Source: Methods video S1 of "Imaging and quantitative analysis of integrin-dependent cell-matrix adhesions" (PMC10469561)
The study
A protocol paper on imaging integrin-based adhesions between cells and extracellular matrix, in fixed and living cells, and on measuring their number, shape and dynamics.

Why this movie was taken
It is one of two example movies of live focal adhesion imaging. The cells are GEβ1, mouse GE11 cells lacking integrin β1 that were given back wild-type human β1; the companion movie uses a β1 mutant (Y795A). They express mCherry-vinculin, a marker of focal adhesions, and the protocol seeds them on coverslips coated with fibronectin or another matrix protein. Single panel, TIRF microscopy (63× oil, penetration depth 90 nm), so only signal close to the coverslip is seen. Intensity is shown in a black-red-yellow-white colour scale, brightest being white. The stated interval is 1 min for 45 min in total, but the file has 91 frames, so the time per frame is uncertain. No clock or scale bar.

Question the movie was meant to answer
How do vinculin-labelled focal adhesions behave over time in cells with wild-type integrin β1?

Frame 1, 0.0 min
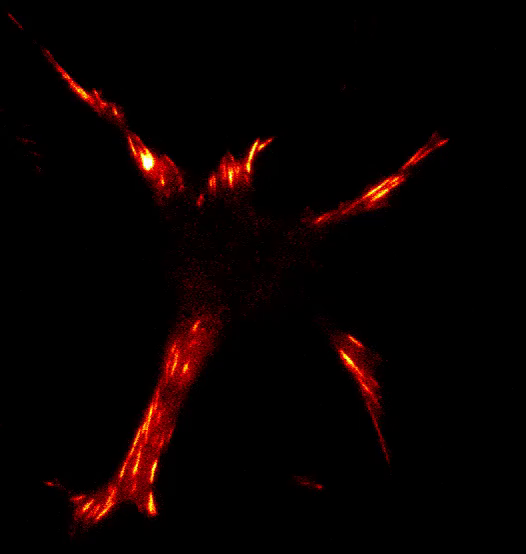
This cell grips its matrix through focal adhesions, in which integrins bind the matrix outside and talin and kindlin inside, linking them to contractile actin bundles. When myosin pulls, talin is known to stretch and expose binding sites for vinculin, which reinforces the actin link. mCherry-vinculin therefore reports adhesions that have recruited this reinforcing layer, though not force itself. The GE11 background lacks β1, so the restored wild-type human β1 supplies the β1-dependent attachment, while other integrins, such as αv-containing ones, may contribute. The movie tests how these adhesions assemble, grow, slide and disassemble when β1 is intact.

At the start the cell is already spread and polarised into several arms, and nearly all its vinculin plaques lie in them. The plaques are elongated along each arm's axis, as expected if actin bundles pull toward the cell body. The broadest arm carries many parallel plaques along its length and splays at its end into a cluster of short ones, possibly a protruding front; the thin, tapering arms could be either extending or retracting. The cell centre has only faint, diffuse signal and no clear plaques, so it holds few adhesions or sits above the thin TIRF layer. One still frame cannot show which plaques are growing or dissolving.

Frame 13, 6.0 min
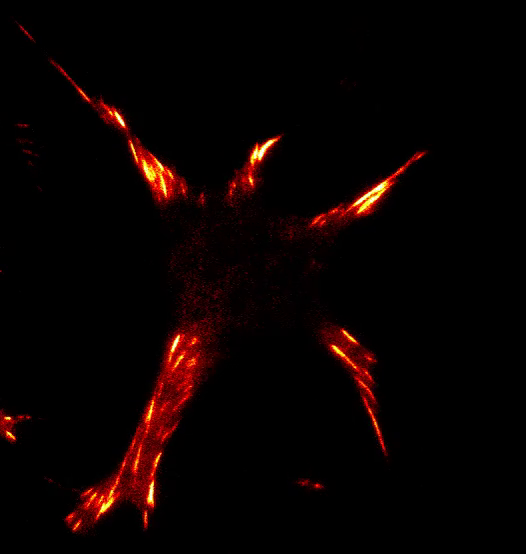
The cell is remodelling its adhesions differently from arm to arm. The broad arm's splayed end pushes out a faint vinculin-poor sheet within about the first 1.5 min, and short plaques then form inside it and on a small new spike beside the fan, while a side process fades. The sheet's outer limit does not advance further after that, so this looks like a brief protrusion stabilised by new integrin adhesions rather than a steadily moving front.

The thin arms on the opposite side pull in: the right-hand one loses its forked tip, and its main plaques shift toward the cell body as they brighten. The arm's summed vinculin signal rises by about half while diffuse vinculin in the cell centre stays level, so merging of plaques cannot explain it alone and recruitment is probable. Such inward sliding with reinforcement is typical when actomyosin pulls on adhesions whose grip at the outer end is yielding. In the opposite thin arm, a compact bright patch resolves into several elongated plaques.

Between these arms, short plaques along the concave edge mostly disassemble within about three minutes, while the neighbouring outer plaque persists and brightens. Adhesion loss is therefore local, not cell-wide.

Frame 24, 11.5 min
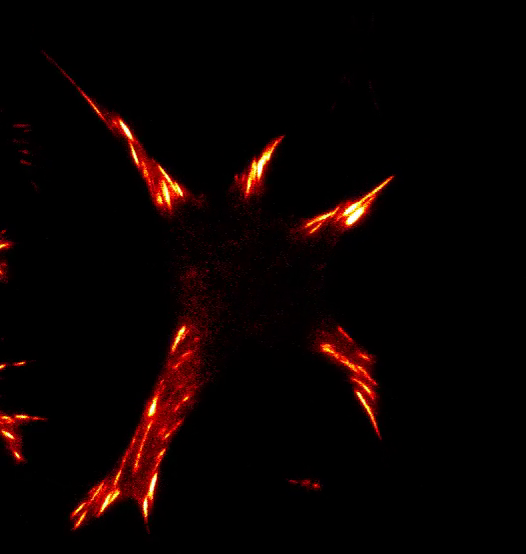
The cell is now drawing in its thin arms while holding on with their inner adhesions. The long upper-left arm and the right-hand arm shorten steadily rather than snapping back, so their outer adhesions yield progressively, probably by sliding and turnover under actomyosin tension. In the right-hand arm, the main plaques slide inward and become shorter, broader and brighter, while those at its base lengthen and brighten. The arm's summed vinculin signal rises by another fifth even as it shortens, while diffuse vinculin in the cell centre stays level. Compaction or merging would leave the sum unchanged, so recruitment probably contributes.

The short upper arm keeps its tip anchored while its plaques extend toward the cell body and its weak basal plaques fade. The lower-right arm shortens only modestly.

The broad arm's fan draws back very slightly, in keeping with a protrusion that was brief, and the plaques formed in it lengthen and brighten in place. Neighbouring cells, in contrast, extend new vinculin plaques into the field, so retraction is not a general response here.

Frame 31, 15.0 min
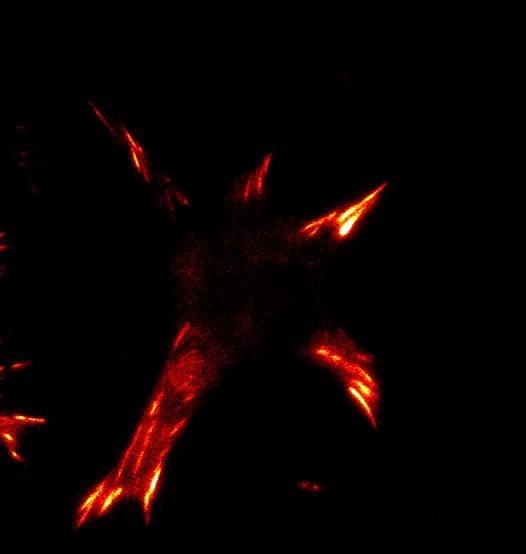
The cell seems to be losing its hold on the upper-left arm, although how suddenly is uncertain. That arm first draws in slowly; its outermost strand then fades and breaks up, and within the next half minute its visible end lies much closer to the cell body and its basal plaques almost vanish. Failure of the outer adhesions under tension could do this. However, the short upper arm, whose plaques had just brightened, dims in the same step, and so do a neighbouring cell's plaques on that side. A focus or illumination shift is therefore likely to contribute, and vinculin loss cannot be read from this frame alone.

The right-hand arm still holds: its inner plaques slide slightly toward the cell body and stay very bright. The lower-right arm shortens as its plaques bunch together and brighten, again linking retraction with local vinculin accumulation. The broad arm's fan draws back only slightly, and its plaques largely persist, so it remains a stable anchor.

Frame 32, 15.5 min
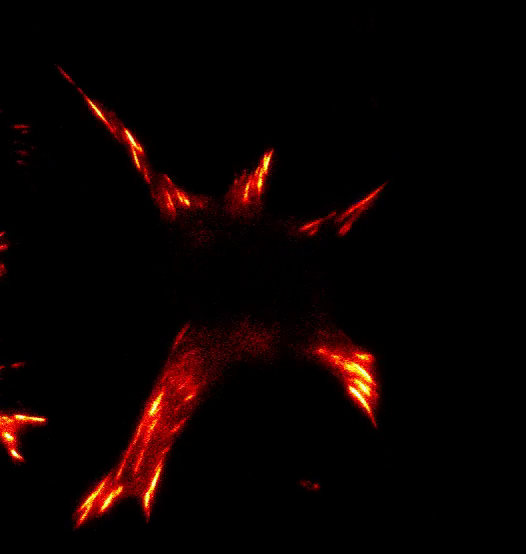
The cell still holds its upper-left arm. The outer strand and basal plaques are visible again in essentially their earlier positions, and the short upper arm and the neighbouring cell's plaques on that side brighten with them. Adhesions are unlikely to dissolve and rebuild in the same arrangement within a minute, so my suggestion at 15.0 min that this arm was losing its hold was wrong: uneven TIRF illumination or focus probably hid plaques that never left.

The right-hand arm now dims sharply, together with the neighbouring band of cell centre, yet its tip and the outlines of its inner plaques stay in place. Rapid vinculin release under intact adhesions is possible, but the opposite brightness changes elsewhere make the same imaging effect more likely. The arm's earlier brightening was different: it built up steadily over about 13 min while diffuse vinculin in the cell centre and broad arm stayed level, so it still probably reports recruitment. The broad arm's fan and the lower-right arm's tip barely move, so the cell's anchorage is largely unchanged.

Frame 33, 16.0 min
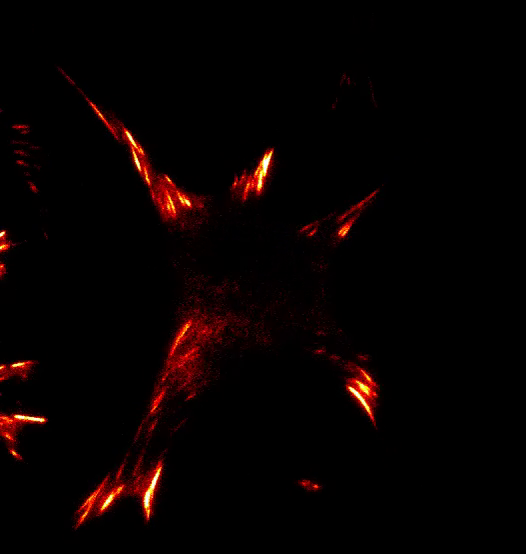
The cell keeps its grip through the same adhesions, and the right-hand arm is the only one that may have drawn in a little further. Its visible tip lies slightly closer to the cell body while its inner plaques hold position, as expected if the outer grip yields before the inner one, although dimming of the thin tip could exaggerate this.

In the broad arm, diffuse vinculin, probably cytoplasmic, almost disappears along the shaft, and the plaques there dim in place. Yet the fan's plaques stay anchored, and the plaque at the arm's base brightens. Local lifting of the membrane could cause this, but plaques at the base of the lower-right arm dim too, while neighbouring cells' plaques brighten. Another shift in TIRF illumination or focus is more likely than adhesion disassembly, so plaque positions remain better evidence than brightness.

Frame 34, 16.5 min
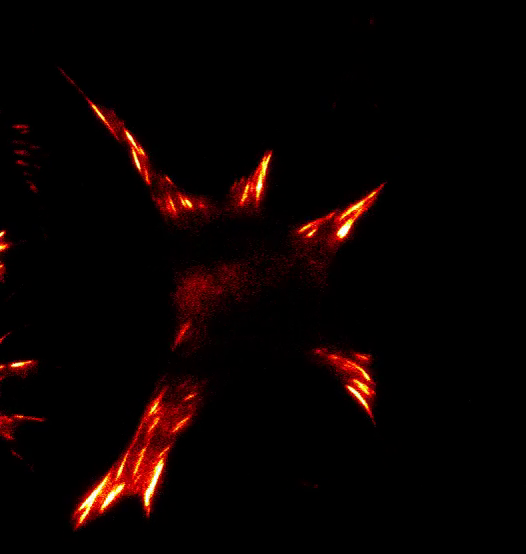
The cell has kept its adhesions in the broad arm, and little real remodelling is visible over this half minute. The shaft's long parallel plaques return in their former positions, together with the diffuse, probably cytoplasmic, vinculin around them. New assembly would be unlikely to recreate that pattern so quickly, so the shaft was probably never released. The arm's basal plaque now dims in place, and diffuse signal disappears across the whole width of the arm just beyond it. A band of weak TIRF excitation explains this better than disassembly, although brief membrane lifting remains possible.

The right-hand arm's plaques brighten again and its thin tip is visible as far out as before, so the slight retraction I suggested at 16.0 min was probably just dimming. The lower-right arm's basal plaques also recover, while its tip draws in only marginally. Stable plaque positions suggest mature adhesions are holding the cell against contraction, but vinculin turnover within them cannot be judged here.

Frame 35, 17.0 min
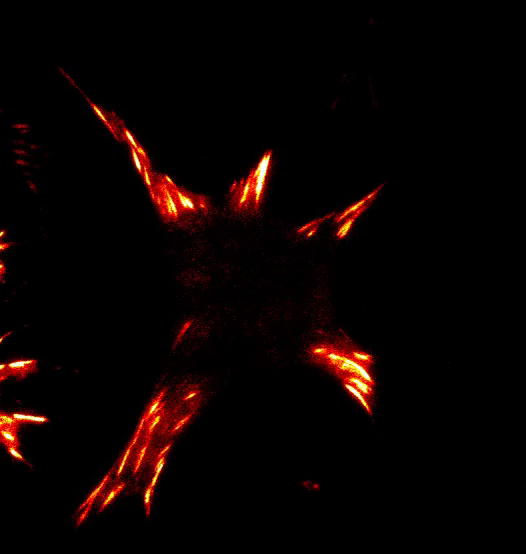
The cell holds nearly all its adhesions in place, and the one change likely to be real is a slight further retraction of the lower-right arm. Its outermost plaque ends a little closer to the cell body although the arm as a whole brightens, so dimming is a less likely explanation than at the right-hand arm's tip at 16.0 min. Its inner plaques stay put, which fits actomyosin pulling the outer end inward while the inner adhesions resist, although a single half-minute step is weak evidence.

Elsewhere, vinculin signal changes without matching movement. The broad arm's fan plaques dim and look thinner but keep their arrangement, and the right-hand arm dims with its tip in place. Meanwhile the upper-left arm's basal plaques, the short upper arm and a neighbouring cell's plaques brighten. Such opposite changes, across separate cells, again suggest uneven TIRF excitation rather than vinculin exchange. Apparent plaque width is therefore also unreliable here as a sign of growth or disassembly.

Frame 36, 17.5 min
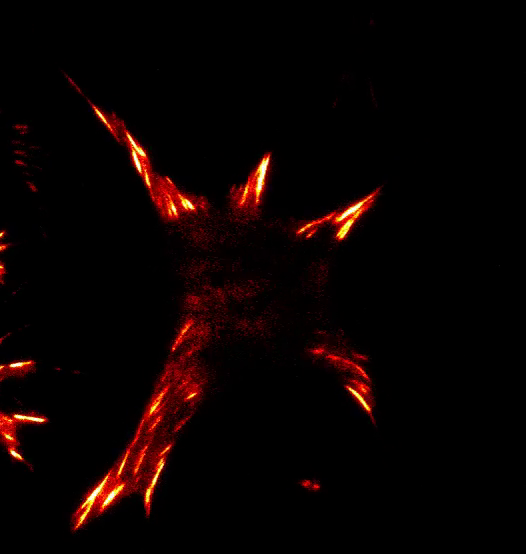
The cell's adhesion pattern holds, and the lower-right arm's thin tip is visible farther out again although most of its plaques dim. The retraction I suggested there at 17.0 min was therefore probably a faint tip escaping detection. Its plaques keep their arrangement, so uneven TIRF excitation remains likelier than abrupt vinculin release.

The right-hand arm may be drawing in slightly: its tip lies closer to the cell body and its inner plaques shift a little the same way, while the arm brightens. Continued actomyosin pulling could do this, but the step is small.

The broad arm's diffuse, probably cytoplasmic, vinculin now fills the former gap at its base, around a basal plaque that has not moved, so that region was probably attached throughout. Similar faint signal appears beneath part of the cell centre without distinct plaques. This suggests that some central membrane lies within TIRF reach but carries few mature adhesions, leaving anchorage concentrated in the arms.

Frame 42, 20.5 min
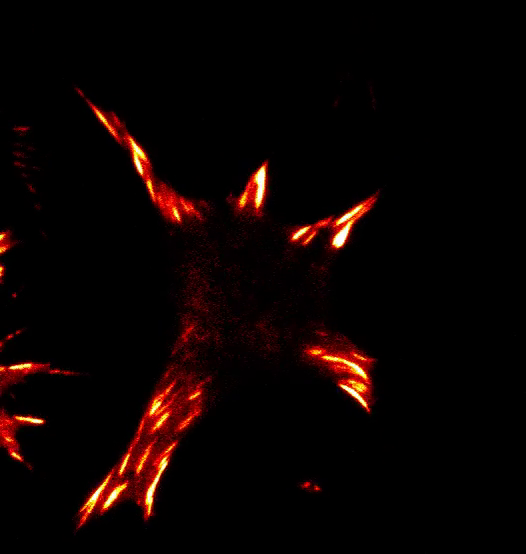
The cell is pulling its thin arms further toward its body, and the movement now builds steadily over several frames, so it is unlikely to be flicker. The upper-left arm loses most length at its tip while its inner plaques largely hold. In the short upper and right-hand arms, the plaques slide inward and their inner ends become broader and brighter. This fits actomyosin dragging adhesions whose outer grip yields, with vinculin recruited or compacted at the inner end. The lower-right arm's tip also draws in, and its outer plaque shifts inward, supporting the retraction I withdrew at 17.5 min.

The broad arm barely retracts. Its basal plaque fades over the last minute while shaft plaques farther out become more distinct, possibly local disassembly beside reinforcement, though uneven excitation remains a concern. The central signal's stripes vanished within half a minute, so that pattern was probably optical; faint diffuse vinculin remains. A neighbouring cell's thin process becomes more continuous, perhaps through new adhesion along it.

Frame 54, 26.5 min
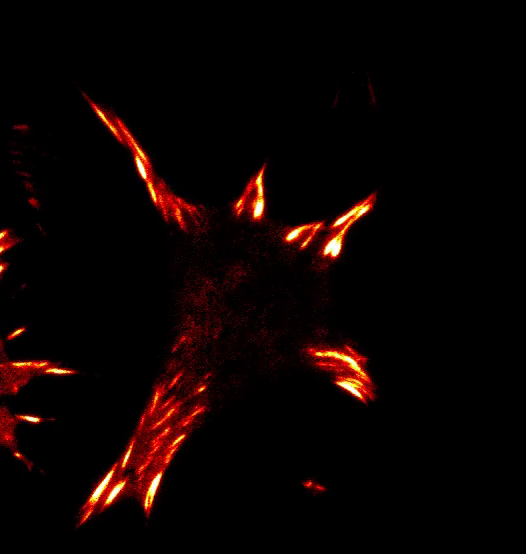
The cell keeps contracting its thin arms, but the inner adhesions now move more than the tips, so it is sliding its plaques as well as shortening. In the right-hand arm, the tip draws in only a little while the inner plaque slides steadily toward the cell body, its broad end dividing into two lobes; the basal pair also shifts inward and thickens. The short upper arm's strongest vinculin moves to its inner end as its outer part thins. Probably actomyosin drags these adhesions inward while they exchange components, losing vinculin at the outer end and gaining it at the inner end. The lower-right arm's outer plaque shortens and its strands bunch together, consistent with compaction.

The broad arm's fan stays anchored while its shaft plaques become more numerous and finer, probably by splitting or new assembly. Small plaques remain at its base, so the disassembly I suggested at 20.5 min was at most partial. A neighbouring cell's thin process gains a distinct vinculin plaque, supporting adhesion maturation there.

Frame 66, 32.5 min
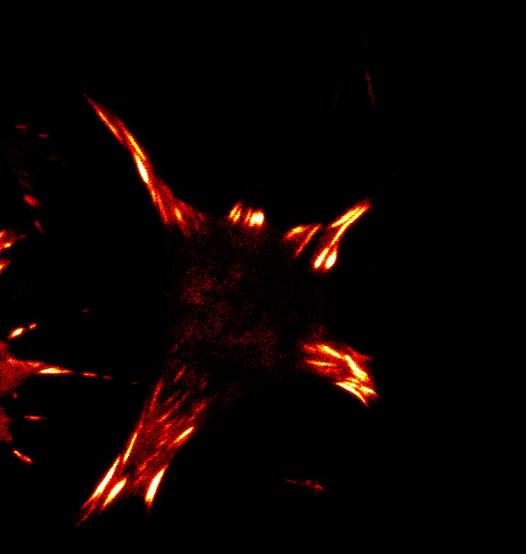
The cell has now pulled in its short upper arm, and vinculin shifts to the inner adhesions before the tip lets go. Between 26.5 and about 29.0 min the main inner plaque's signal rises by roughly 40%, at first with no loss from the outer strands, so recruitment is more likely than simple transfer. The tip then collapses, fastest between about 29.5 and 32.0 min, withdrawing several times farther than the inner plaques slide and leaving a row of short, very bright plaques at the cell edge. During the collapse itself the main plaque does not brighten further and dims somewhat, while the smaller plaques beside it have gained signal. Outer adhesions have therefore disassembled or been drawn in, while the inner ones hold and probably carry the actomyosin load.

In the right-hand arm, the inner plaque's two lobes separate into two elongated plaques that keep sliding inward, while the tip draws in only slightly. Actin bundles pulling in parallel could split an adhesion this way. The lower-right arm stops shortening: its long plaque breaks into shorter strands and an inner plaque becomes distinct, so the compaction I suggested at 26.5 min has given way to splitting.

The broad arm's fan stays anchored. A neighbouring cell's process gains a string of small plaques farther out, probably new adhesions along a thin protrusion.

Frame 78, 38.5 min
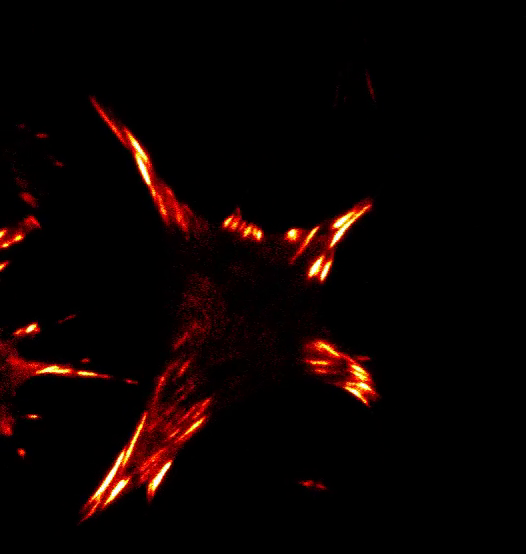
The cell now slides its inner adhesions and splits some of them, while most arm tips hold. In the right-hand arm, the paired plaques move steadily toward the cell body and their link to the outer plaques thins, although the tip stays in place. The outer adhesions therefore still grip while the inner ones yield, probably as actomyosin pulls and components exchange at their ends. One basal plaque compacts into a spot while its partner lengthens inward.

The collapsed short arm's row keeps drifting inward. Its brightest plaque divides from about 35.5 min and weakens, so these adhesions are not the fixed anchors I suggested at 32.5 min. The lower-right arm divides into shorter parallel plaques without shortening, perhaps as separate actin bundles pull.

The broad arm's outermost tip scarcely moves, but plaques along its edges lengthen or slide inward, so its anchorage is also remodelling. Nearby, small plaques along the neighbour's process extend into a longer plaque, consistent with maturation.

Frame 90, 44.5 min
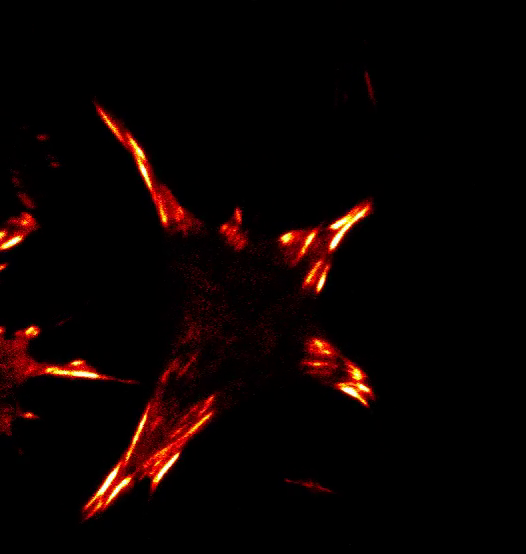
The cell is now disassembling the row of adhesions left by its collapsed short arm. Vinculin fades progressively, and the plaques nearest the right-hand arm disappear by about 43.5 min, leaving a dim cluster with a short outward spike, perhaps a retraction fibre or small protrusion. Neighbouring plaques in the right-hand arm stay bright, so uneven excitation is an unlikely cause. The vinculin gathered there before the collapse was therefore temporary. These adhesions may have lost load or integrin engagement and then come apart. Locally raised contractility is an alternative: in HT1080 cells, adhesions made to slide inward this way lose vinculin and vanish within about 10 min (PMC11217342).

In the right-hand arm, the tip and outer plaques hold while the inner pair keeps sliding inward, becoming narrower, and one member dims. Sliding here is thus no longer accompanied by brightening. The lower-right arm holds its tip but loses strands between its inner and outer clusters, so turnover is local even within one arm.

The broad arm's two ends now behave differently. Its main tip hardly moves, but its side prong draws in farther than any other tip of the cell, its bright plaque sliding inward while plaques along that edge form longer strands. Broad arms can therefore yield too, one adhesion cluster at a time. In the neighbour's process, separate plaques join into one long plaque, supporting continued maturation.

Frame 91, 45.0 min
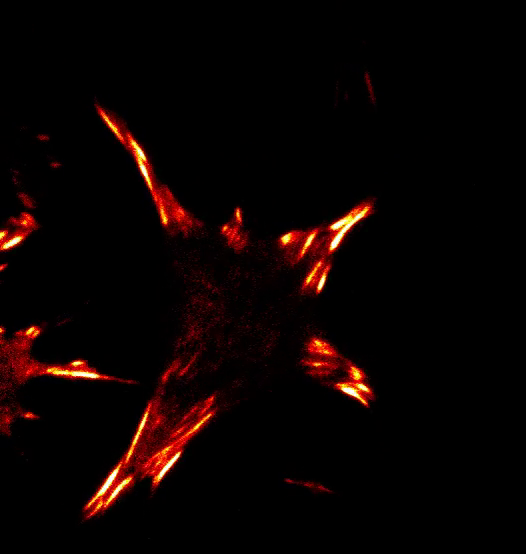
The cell's adhesions barely change over this last half minute, so the slower remodelling goes on within arms that keep their grip. The right-hand arm's inner pair and the lower-right arm's two clusters hold position. The broad arm's side-prong plaque shifts very slightly inward, in line with its earlier sliding but too little to count alone. The remnant of the short arm stays dim, yet its outward spike and a few strands persist, so its disassembly is incomplete. The neighbour's long plaque is also unchanged.

Across the movie, with wild-type β1, vinculin-labelled adhesions persist for many minutes while sliding, splitting or merging, and turnover is local. Thin arms do most of their shortening before about 32 min and mostly drag their inner plaques inward. The broad arm's main tip remains the steadiest anchor, but its side prong gives way late, when the remaining thin arms' tips largely hold. Actomyosin pulling is the likely cause, but force was not measured. How far this depends on β1 needs the Y795A comparison, and any rates depend on the uncertain frame interval.

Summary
This cell holds its matrix through integrin adhesions, where vinculin is known to reinforce the talin–actin link under myosin tension. The adhesions sit mainly in the arms, and over 45 min the cell draws its thin arms inward while the broad arm's main tip anchors it most steadily.

Early on (0–11.5 min), the upper-left and right-hand arms shorten progressively and lose their outer adhesions. The right-hand arm's summed vinculin signal nearly doubles while diffuse signal stays level, so its sliding plaques probably recruit vinculin. From 15.0 to 17.5 min, opposite brightness changes over largely unmoved plaques probably reflect uneven TIRF excitation, so the adhesions persist while slow shortening continues beneath the flicker. By 32.5 min the short upper arm has collapsed to a row of bright plaques, and the right-hand arm's inner plaque has split in two as it slides inward. From 32.5 to 45.0 min, that row mostly disassembles and the split pair keeps sliding, while the remaining thin arms' tips largely hold. The broad arm remodels its shaft and edge plaques, and its side prong now retracts farther than the other tips. A neighbouring cell meanwhile builds a long plaque. Actomyosin pulling probably drives the sliding.

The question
The movie answers this partly. With wild-type β1, many vinculin-labelled adhesions persist for many minutes yet keep changing: they slide inward, split, join and disassemble locally. Comparing 0.0, 15.5, 32.5 and 45.0 min shows the thin arms shortening, while 32.5 and 45.0 min show continued inward sliding in the right-hand arm, loss of the short arm's plaques and retraction of the broad arm's side prong. Assembly is clearest in the neighbour's process at those same times.

Comparing 15.5 and 17.0 min shows why a brightness change in one step cannot be read as vinculin recruitment; only slow changes against a steady diffuse signal can. The brightest plaques also reach the display's ceiling, so their gains may be underestimated. One main cell, uncertain timing and no tracking of individual plaque lifetimes prevent firm rates. The companion movie, apparently the Y795A mutant, shows two cells with about four times as many plaques in the field, mostly shorter and spread under the whole cell. That is only a hint about β1, because each movie shows a single field and the cells differ in number and spreading.

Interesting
1. The right-hand arm's inner plaque divides into parallel plaques that slide together (26.5–45.0 min). Separate actin bundles may pull one adhesion apart. I am confident of the split, but not its cause. Imaging actin with vinculin, then partly inhibiting myosin, would test it.

2. The short arm's main inner plaque gains vinculin before the tip collapses (about 26.5–29.0 min), does not brighten further during the collapse (to 32.0 min), and fades from about 36 min, so that the row is largely gone by 44.5 min. Load may recruit vinculin until the outer grip fails, and the adhesion may then come apart as load or integrin engagement falls. In HT1080 cells, locally raised traction likewise precedes adhesion sliding and disassembly (PMC11217342). I am confident of the sequence and moderately confident it is biological. A vinculin tension sensor with an integrin label and a membrane-marker control would test it.

3. The broad arm's main tip stays put while thin arms retract, yet its side prong yields late. Adhesions spread across a wide arm may share load until one cluster gives way, or parts of the cell may differ in contractility. I am confident of the difference in this cell, but its cause is a guess. Traction force microscopy, or spreading cells on patterned matrix that sets arm width, would test it.

